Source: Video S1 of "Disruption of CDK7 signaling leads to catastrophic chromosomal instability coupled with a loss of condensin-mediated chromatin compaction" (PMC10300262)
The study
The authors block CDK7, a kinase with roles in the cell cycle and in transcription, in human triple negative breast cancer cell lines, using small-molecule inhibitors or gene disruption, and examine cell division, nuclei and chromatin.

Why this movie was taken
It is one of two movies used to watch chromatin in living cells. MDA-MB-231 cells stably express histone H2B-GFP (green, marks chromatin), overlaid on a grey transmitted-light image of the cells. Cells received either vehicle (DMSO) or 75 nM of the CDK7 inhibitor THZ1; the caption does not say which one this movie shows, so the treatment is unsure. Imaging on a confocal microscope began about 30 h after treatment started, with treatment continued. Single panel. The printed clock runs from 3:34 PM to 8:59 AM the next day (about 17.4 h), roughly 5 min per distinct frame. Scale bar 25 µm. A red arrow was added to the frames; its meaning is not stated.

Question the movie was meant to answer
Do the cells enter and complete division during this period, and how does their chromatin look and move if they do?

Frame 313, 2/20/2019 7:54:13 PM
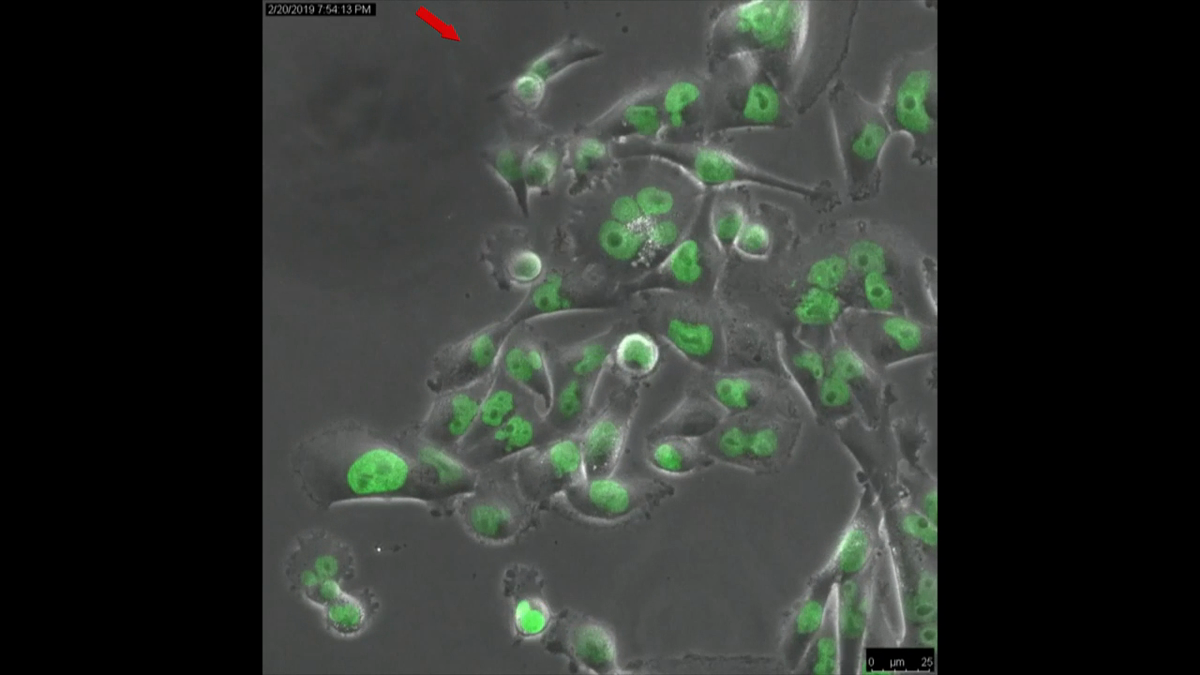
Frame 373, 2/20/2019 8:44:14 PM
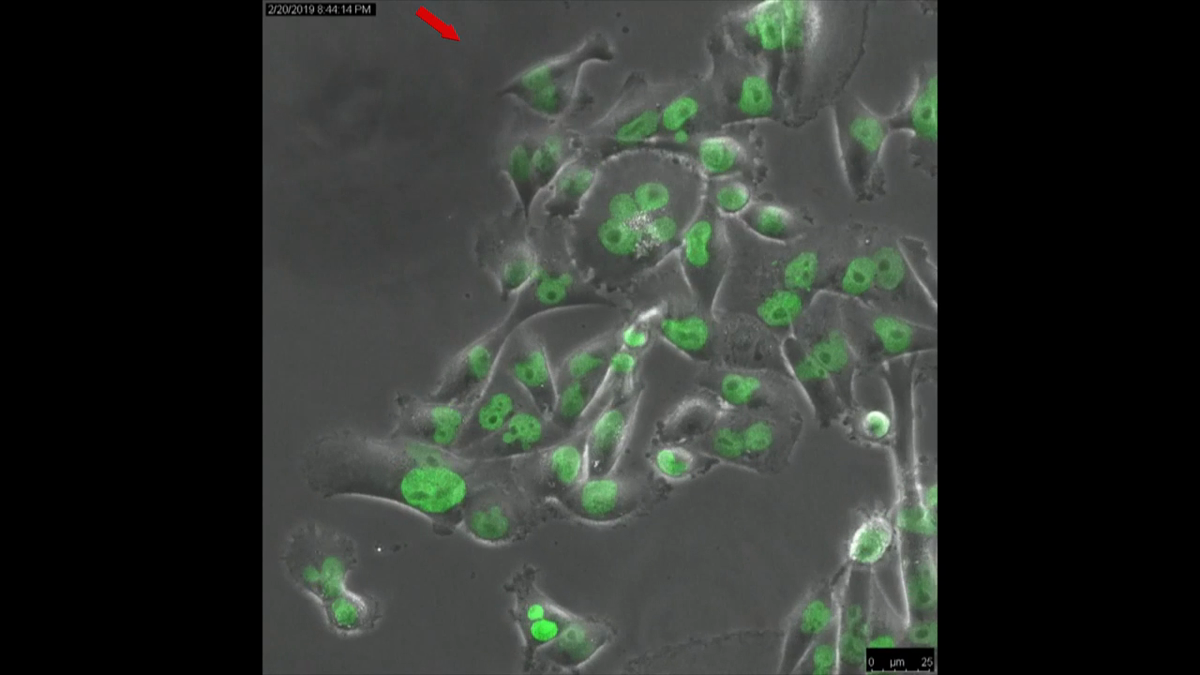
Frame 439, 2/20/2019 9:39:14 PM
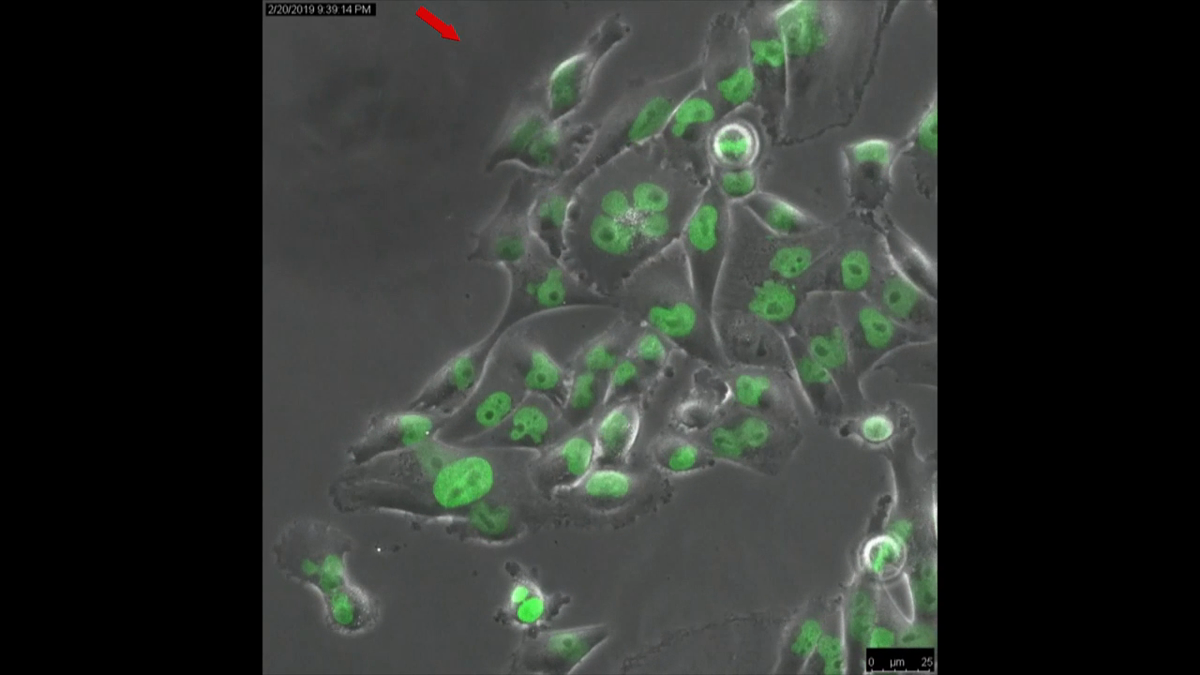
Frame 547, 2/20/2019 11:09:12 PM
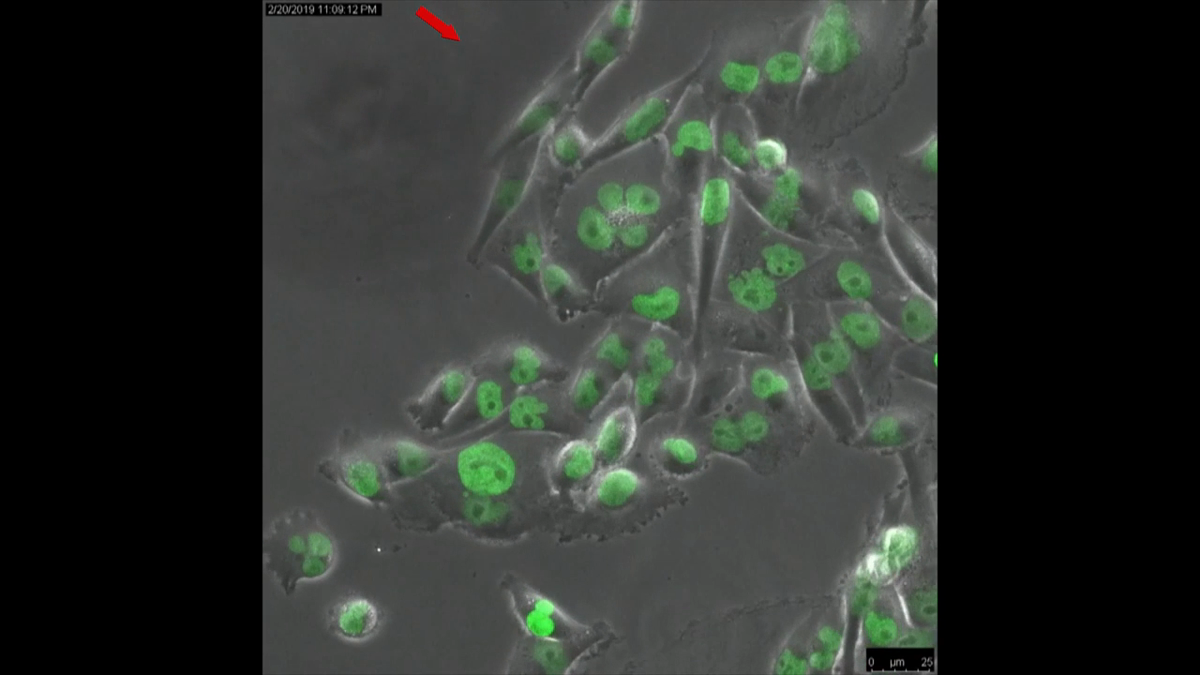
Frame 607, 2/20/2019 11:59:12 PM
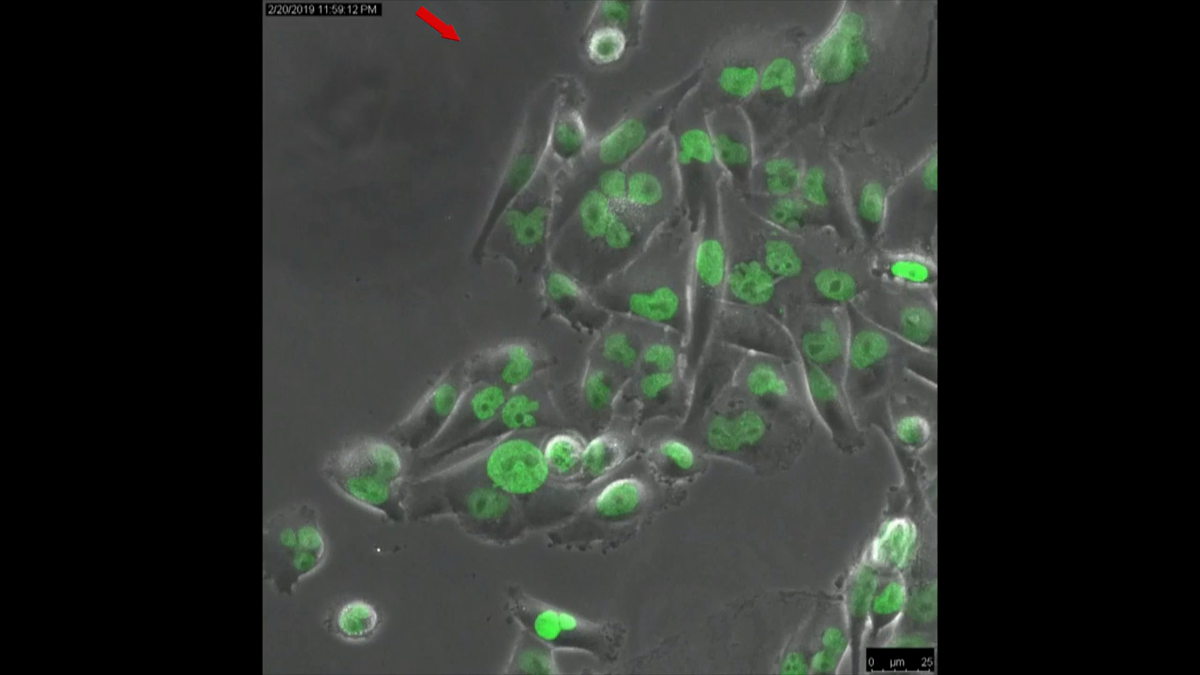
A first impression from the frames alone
A scalloped, finger-edged interphase nucleus that later becomes smoother. Frames: from about 7:30 PM one nucleus has a comb-like edge of small lobes. The lobes are most obvious at 9:29-11:09 PM, shift around its margin, and are less deep from about 3 AM, leaving a rounder, grainy nucleus. Its close neighbours stay smooth or oval. The chromatin does not clump into a mitotic figure. Inference: microtubule bundles or many centrosomes could indent a soft envelope, a patchy lamina could herniate between forces, or incompletely merged chromosome territories from an abnormal mitosis could be smoothing out. Gradual smoothing over hours would argue for active forces or remodelling rather than a fixed shape. Not covered in the notes.

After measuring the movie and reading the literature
One cancer nucleus keeps finger-like lobes for hours
In what is probably an untreated breast cancer cell, one nucleus out of three that were measured carried stubby finger-like lobes along one side for several hours without dividing; the lobes came and went slowly, for a reason that this movie cannot show.

A cell nucleus is usually kept smooth by the lamina under its envelope, and MDA-MB-231 nuclei often fail at this. The question was whether one nucleus in Video S1 becomes comb-edged and later smooths. First, what is not secured: the late smoothing is partly hidden by a rounded cell, and the cause of the lobes was not imaged.

The comb is real, in one of three adjacent nuclei measured. Raw green images show stubby fingers and a round knob along one side that can be followed between 5-min images. Over frames 421-760 its solidity was 0.918 (median), against 0.957 for the neighbour and, below frame 860, 0.967 for a third nucleus; narrow notches were present at 42 of 51, 2 of 47 and 2 of 24 time points. A first measurement on the colour-difference plane missed fingers that the eye can see, so it was replaced.

The nucleus was crinkled by frames 286-322. Notch area rose from below 1% to 2.4-4.3% at frames 481-624, although fingers are visible slightly earlier. The rim pattern is slow: correlation 0.91 after 5 min and 0.51 after 90 min, with about 20 degrees of turn. This nucleus did not divide in view.

I first read this as folds opening into fingers while the nucleus flattened. The test went against it. Area and notching rise together at frames 361-540 (solidity rho -0.71), but with time removed little is left (-0.13), the sign reverses at 613-860 (+0.52), and the smoother neighbour drifts in a similar way at 421-540 (-0.42). The claim is withdrawn.

Notches fell to about 0.5% at frames 817-864, just when the rounded cell lay against the lobed side, and lobes can be seen again at 952-1042. So 'later smoother' is only partly supported.

The cause remains open: a slack or patchy envelope (about 0.4), vimentin or actomyosin indentation (0.3), or an earlier abnormal mitosis (0.15). Microtubules are less likely, because nocodazole left MDA-MB-231 nuclear shape unchanged elsewhere.

The source paper counts dysmorphic nuclei in fixed cells and uses the videos for mitoses and bridges. S2 matches its THZ1 panel and S1 divides, so S1 is probably vehicle (inference); the finding then says nothing about CDK7. Lobulated nuclei are about 20% in this line. What is left is the time course of a single ordinary dysmorphic nucleus. Lamin and vimentin live markers with z-stacks would be needed.

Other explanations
(1) Local indentation by vimentin or actomyosin. For: vimentin gathers at nuclear concavities in MDA-MB-231 and its depletion rounds nuclei; blebbistatin raises MDA-MB-231 circularity in one study (PMC5527285); here the lobes are one-sided. Against: blebbistatin did not restore shape in the other MDA-MB-231 study; no marker in the movie. About 0.3. (2) Microtubules or many centrosomes. Against: nocodazole did not change MDA-MB-231 nuclear shape and rarely changed giant-cell wrinkles. Neither was imaged here. About 0.07. (3) Leftover lobes from an abnormal mitosis. For: in the same movie a cell in metaphase at frames 448-466 and anaphase at 478 is followed by a deeply lobed nucleus nearby at 592-718 (1 case, lineage probable, not proved). Against as sole cause: the target did not divide in view and its lobes deepened about 6.5 h after the start. About 0.15. (4) Overlapping micronuclei or focus change. Against: fingers are continuous with the nucleus and keep identity over consecutive 5-min images, texture is stable; one small bleb looks detached at 550-592. About 0.05. For the late smoothing alone, cover by the rounded cell, and ordinary unwrinkling as area re-expands (rho +0.52), are both open.

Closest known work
Nearest: PMC11647624 (passages opened): same cell line, ~60% crumpled and ~20% lobulated nuclei, vimentin at concavities, nocodazole and blebbistatin without effect; fixed-cell scoring in the passages read, so what is left here is only the hours-long course of one nucleus. PMC13378562 (passages opened): wrinkled laminae in giant ovarian cancer cells, persisting when spread; different cells and marker. PMC5527285 (passages opened): actomyosin-driven dysmorphia in interphase, including MDA-MB-231, with H2B and envelope time-lapse; perturbed cells with envelope rupture. PMC10308086 (passages opened): excess lamina area makes folds that smooth out in fully spread cells; a model with fixed examples, no finger growth in the passages read. PMC12910434 (abstract only): flatter endothelial nuclei are less wrinkled; not opened.

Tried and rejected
Flattening makes the fingers: my own first reading, withdrawn after a check (partial rho -0.13; sign reversed at frames 613-860; neighbour shows a similar drift). Polar half-maximum contour: leaks into touching neighbours. Chroma-plane segmentation: smooths away visible fingers. Automatic track: good only at about frames 331-907; hand anchors used afterwards. Half-sector roughness for late frames: neighbours make false peaks (smooth neighbour up to 0.174). Lobe angle against nucleolus angle: both turn the same way over frames 481-732 (lobes -138 to -112, nucleolus 94 to 153 degrees) but diverge later where the lobed side is covered; locking is not shown.

